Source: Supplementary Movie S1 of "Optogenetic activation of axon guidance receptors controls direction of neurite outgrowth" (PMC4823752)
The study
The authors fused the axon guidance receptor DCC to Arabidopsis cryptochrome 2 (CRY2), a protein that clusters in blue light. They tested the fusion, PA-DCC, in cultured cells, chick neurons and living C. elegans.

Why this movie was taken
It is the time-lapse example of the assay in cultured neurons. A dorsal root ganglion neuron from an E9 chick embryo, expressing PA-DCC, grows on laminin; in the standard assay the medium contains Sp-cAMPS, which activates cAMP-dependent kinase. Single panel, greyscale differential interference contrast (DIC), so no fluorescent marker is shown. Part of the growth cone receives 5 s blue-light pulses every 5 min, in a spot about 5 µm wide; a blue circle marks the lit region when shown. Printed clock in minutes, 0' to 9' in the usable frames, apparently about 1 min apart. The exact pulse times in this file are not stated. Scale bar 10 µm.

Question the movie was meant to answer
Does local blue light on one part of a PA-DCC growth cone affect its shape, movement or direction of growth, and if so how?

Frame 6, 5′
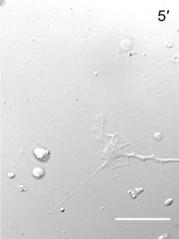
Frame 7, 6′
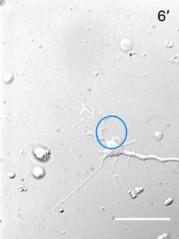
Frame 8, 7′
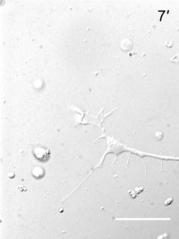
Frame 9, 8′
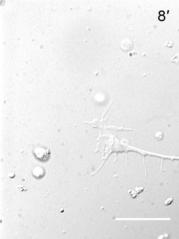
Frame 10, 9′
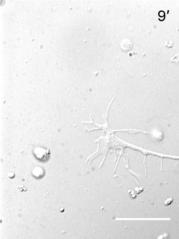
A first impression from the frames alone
Reorientation toward the lit flank follows the mark, but the bias is already present one frame earlier. Seen: branched protrusions gather on this flank and the opposing filopodium starts shortening at 5′; the light is first marked at 6′; the end of the shaft angles toward the lit flank at 9′. Inference: light may have stabilised a choice already being made, a gating effect rather than an instructive one. This bears directly on the purpose of the movie.

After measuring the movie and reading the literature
Nerve tip leans after light, not before
In one filmed nerve tip carrying a light-switchable receptor, the turn toward the blue spot appeared only after the first flash, and the lean thought to come a minute earlier was no larger than ordinary minute-to-minute flicker.

The first reader suspected that this growth cone was already choosing the lit side one minute before the light, which then merely approved the choice. The limit comes first: this is one cone with no mock-lit partner, so the movie alone cannot show cause.

The turn after the mark is real. The distal shaft tilts toward the lit flank by 7.9±1.3 degrees in minutes 1-5 with no trend, then by 12.7 at 7', 16.9 at 9' and 18.9 at 10'. All 19 frames after 6' exceed every pre-light value, and a second tracer agrees. The gain is uneven: most of it follows the first pulse, with small changes afterwards and a slight fall after the last.

A bias arising before the light does not stand out. The lit-side share of protrusions flickers between 0.50 and 0.67 in minutes 0-5; at 5' it is 0.56, third lowest of six. The same measure reaches 0.92 at the end. It is a noisy readout: at 10'-13' and 19' it falls back into the pre-light range, and a mild lit-side excess, 0.58 on average, was present from the start. The opposing filopodium had begun to shorten at 5', from 17.1 to 15.5 um, but collapsed only between 7' and 8'; another stood on that flank at 10'-12', and the lit flank lost its own long filopodium at 5'. Imaging brightness and noise change at 6', so thin processes are not equally visible across the mark.

The paper carried out much of what the reader asked for. Pulses fell at 6, 11, 16 and 21 min. Fourteen of 16 PA-DCC cones turned more than 25 degrees, while 18 without the receptor and 13 with a light-blind mutant averaged near zero; ten of ten followed a relocated spot. In the Fig 3a example the long filopodia pointed left, the spot was right, and the axon went right. Fig 3e's second spot gives a similar example, though both were chosen by the authors. In worm Movie S3 the lit, shorter end extended. A pure gating account does not predict these.

One point cuts the other way. In Fig S4 the average cone turns only after 10-15 minutes, so tilt three minutes after a first pulse is early, and part of it may be spontaneous in this cell. Whether prior asymmetry changes the size or speed of turning is unmeasured. Filopodial asymmetry preceding turning (PMC2577300) and fluctuating DCC direction (PMC3863414) are already in print. I judge the pre-light bias indistinguishable from baseline, and gating not supported.

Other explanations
1. Gating: light only stabilises a choice already made. For: constant mild lit-side excess, opposing filopodium 1.6 um shorter at 5'. Against: no step at 5'; 10 of 10 reversals; repulsion without Sp-cAMPS; 2 of 2 viewed examples turned against visible filopodia. A cone could still gain a new bias before the second spot, which was not recorded. About 0.03.
2. Instructive light with prior asymmetry modulating speed or size. For: compatible with all data, S2 cone reached further on the lit side beforehand. Against: S3. Untested. About 0.08.
3. The early tilt (7'-10') of this one cell was spontaneous. For: earlier than the Fig S4 mean; unlit-receptor cones scatter roughly -40 to +30 deg. Against: flat for five minutes before light, abrupt after it. About 0.04 for the whole turn, higher for the early tilt alone.
4. Display change at 6'. Explains specks and thin-process visibility, not tilt, because 10' shares the state of 5'.

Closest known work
Nearest: PMC4823752 (source, opened): same cell, attraction, controls and reversal; lacks only a pre-light asymmetry measurement.
PMC2577300 (opened, passages): hippocampal cones turn to the side with more filopodia, and asymmetry precedes turning. Same idea; differs because that asymmetry was measured after the stimulus.
PMC3863414 (opened, passages): worm UNC-40/DCC direction fluctuates and a cue biases it. Same receptor family; different cell, no local light.
PMC4728134 (abstract opening only): most R7 filopodia have fast stochastic dynamics.
Left as new: nothing established; only an unmeasured modulation by prior asymmetry.

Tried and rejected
Unconnected segmentation included specks and debris; replaced by a connected version at four thresholds, both reported. Straight-ray filopodium tracer checked by a band search with blank-field threshold; band values after 8' not used, as they miss the new, differently angled filopodium. Distal window x 116-140 unstable, discarded. The 0' angle is disturbed by a passing particle and left out. My earlier wording that each later pulse was followed by holding or more turning was too strong: tilt changes were +9.4, +2.3, +3.7, -2.7 deg across the four intervals. Searches for pre-stimulus asymmetry predicting turning gave no direct match.

